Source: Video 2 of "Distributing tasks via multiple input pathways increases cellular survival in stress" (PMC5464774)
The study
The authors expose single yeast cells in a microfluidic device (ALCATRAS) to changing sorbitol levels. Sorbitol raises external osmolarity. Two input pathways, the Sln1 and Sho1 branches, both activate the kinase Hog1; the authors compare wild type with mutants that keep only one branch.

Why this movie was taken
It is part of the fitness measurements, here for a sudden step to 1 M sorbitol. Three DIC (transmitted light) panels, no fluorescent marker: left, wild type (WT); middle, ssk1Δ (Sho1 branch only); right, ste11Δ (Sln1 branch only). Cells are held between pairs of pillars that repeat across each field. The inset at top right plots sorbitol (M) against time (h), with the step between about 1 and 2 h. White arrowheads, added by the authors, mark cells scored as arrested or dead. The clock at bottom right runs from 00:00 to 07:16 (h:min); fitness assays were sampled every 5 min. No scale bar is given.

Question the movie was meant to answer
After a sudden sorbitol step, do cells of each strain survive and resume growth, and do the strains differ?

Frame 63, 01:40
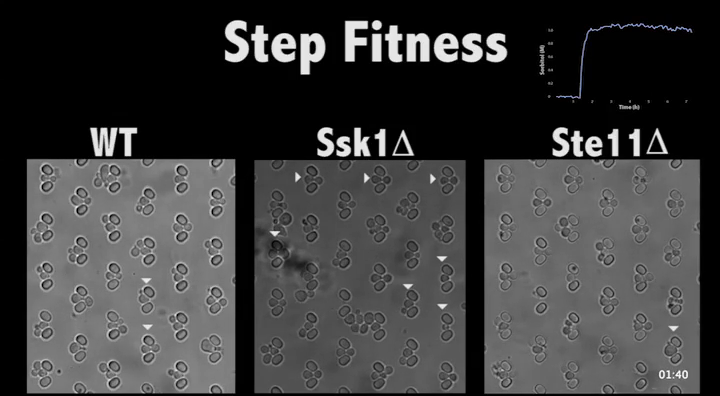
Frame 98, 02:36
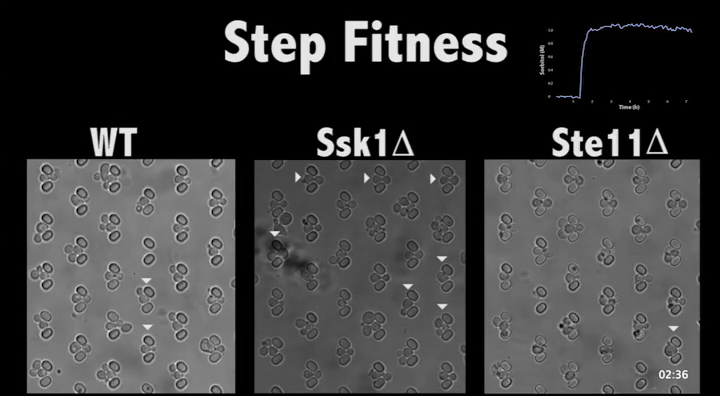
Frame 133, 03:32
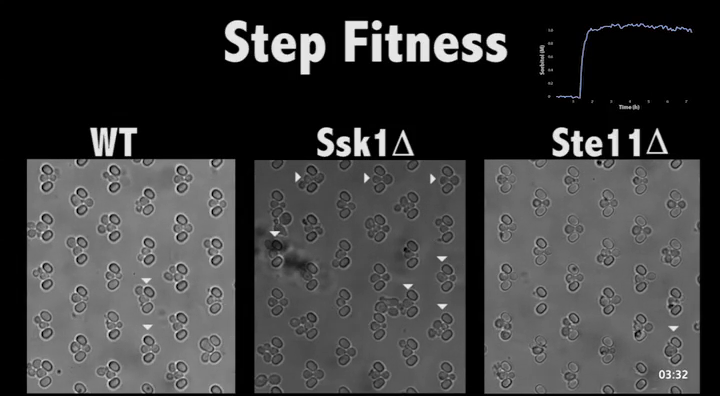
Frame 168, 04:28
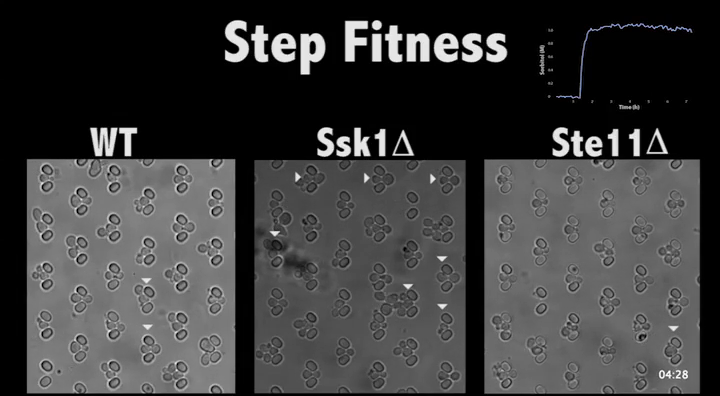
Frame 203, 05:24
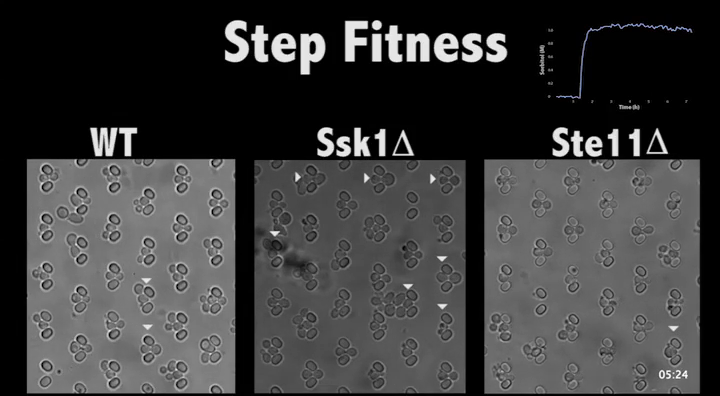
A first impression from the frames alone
Failure is delayed: these cells divide once after the step, then hold the first bud begun in sorbitol. Frames: both cells lose a daughter after the sorbitol rise (WT near 02:30, ssk1Δ by about 01:52). Each then starts a bud that enlarges to the end and is never released. Inference: the acute water loss did not block them. The failing cycle is the first one begun wholly under high osmolarity, so some function set up early in that cycle (septin ring, spindle orientation, replication control) may be faulty. An early mechanical loss of the first daughter is the main alternative.

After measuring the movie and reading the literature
Some failing yeast divide once, then stall budded
Two of ten yeast positions marked as arrested or dead after a sudden sorbitol step held cells that shed a daughter after the step, started another bud in sorbitol, and kept it for about five hours until filming ended; the other eight failed in other ways.

What cannot be settled comes first: nothing in transmitted light shows whether a held bud is still one cell with its mother, and I did not count every unmarked cell.

The authors' arrows mark positions that failed after a step to 1 M sorbitol. The reader asked whether two of them failed late. They did: 2 of 10 marked traps. The step reaches all panels at about 1:20-1:36. The lower marked wild-type cell already carried a bud, shed that daughter by about 2:32, and held its next bud for 4.7 h. The middle top-row ssk1Δ cell shed its daughter by 1:52 and held its next bud for 5.4 h, until it was larger than the mother. Most of 12 unmarked neighbours that I chose shed daughters every 1.2-2 h, so the method sees releases.

The wild-type daughter was probably not torn off unfinished, since the next bud is visible at the neck before it leaves, as in healthy neighbours. The ssk1Δ case is less clear.

The pattern is not the rule. Of the other eight marked traps, four hold buds begun before the step, one makes its first bud afterwards without a prior division, and three hold none. Several kinds of failure share one label.

Video 3 gives weak support. Three of eight marked traps, all ste11Δ, release a daughter after sorbitol starts rising and hold the next bud, but only one began the shed bud clearly before the ramp; one began near its onset and one during it. Unmarked cells there mostly cycle on, yet some hold late buds for 2-4 h after other divisions, as does one unmarked wild-type cell in Video 2. Stalling is thus not confined to the first cycle in sorbitol.

The stopping point is inferred. The outgrown ssk1Δ bud suggests an undivided cell. The wild-type bud and the Video 3 buds do not outgrow earlier releases, and daughters here leave when the next bud pushes them, so a finished daughter beside a mother that no longer buds is nearly as likely. Septin, spindle and replication ideas are untested.

The paper scores such cells as not resuming the cycle and, in Figure 6A, plots only fractions. The nearest paper I opened is a model predicting arrest in the G1 that follows a completed division. What remains new is two filmed cells that bud before stopping: a small, real observation, not a general mechanism.

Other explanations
1. Finished daughter lodged; mother stops budding (G1 arrest or senescence): about 40%. For: release coincides with next-bud emergence; no outgrowth in WT or in the 3 Video 3 cells. Against: the held body does not bud either, so both cells must stop; the ALCATRAS paper says downstream daughters separate rapidly on completing cytokinesis.
2. First daughter torn off unfinished: about 5% WT, 10-15% ssk1Δ. Against: next bud seen behind it in WT; in ssk1Δ a new bud is present in the next image.
3. Stalling not tied to the first cycle in sorbitol (random late arrest, ageing): about 30%. For: unmarked WT trap 11 holds from about 4.5 h (2.8 h); several unmarked ste11Δ cells in Video 3 hold late buds for about 2-4 h after other divisions; t3 stalls in a second in-sorbitol cycle. Against: both Video 2 cells stall straight after their first post-step division.
4. Slow cycle cut off by film end: about 10%. Against: 4.7 and 5.4 h versus 1.2-2 h in most neighbours viewed.
5. Scoring selection: arrows pick cells that stop, so 'no further division' is circular; release and rebudding are not. In the marked ssk1Δ top-left trap a further bud-like body grows from about frame 91-98, parent uncertain.
(1 and 3 overlap with each other and with the main reading; figures are not exclusive.)

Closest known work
PMC3707922 (opened) is nearest: a mathematical model in which cells stressed in late G2/M leave mitosis early and arrest in the next cycle. Same: the current division completes, the stop comes one cycle later. Differs: simulation, NaCl, arrest in G1 and dose-dependent. It also summarises the Hog1-Hsl1-Swe1 G2 arrest (Clotet 2006, cited there, not opened). What is left as new: 2 of 10 marked cells filmed budding again in sorbitol before stopping; if the stop is instead a mother's G1 arrest beside a finished daughter, even that shrinks.
PMC7209309 (opened): calcineurin and Hog1 delay several cell-cycle nodes; no one-cycle delay in passages read.
PMC10990491 (opened): division and death under periodic 1 M sorbitol; no held-bud arrest in passages read.
PMC4065030 (opened): ALCATRAS; daughter removal by flow.
PMC13726689 (search listing only, a check, not opened): long G2/M arrest after DNA damage.

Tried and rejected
General first-cycle rule: rejected, 8 of 10 marked traps differ; 4 hold buds begun before the step, half of the other eight, not quite the reader's 'most'. Video 3 t3 as a strict repeat: rejected, its shed bud began during the ramp. Outgrowth as a common feature: rejected, clear only in ssk1Δ. Automatic release detection by frame differences and edge tracking on unmarked traps: too noisy. Left-hand objects as new ssk1Δ buds: rejected, full-sized in one image. Splices: none; repeats are regular display padding. Not run: full count of unmarked cells, volume segmentation, nuclear or neck state (no marker).

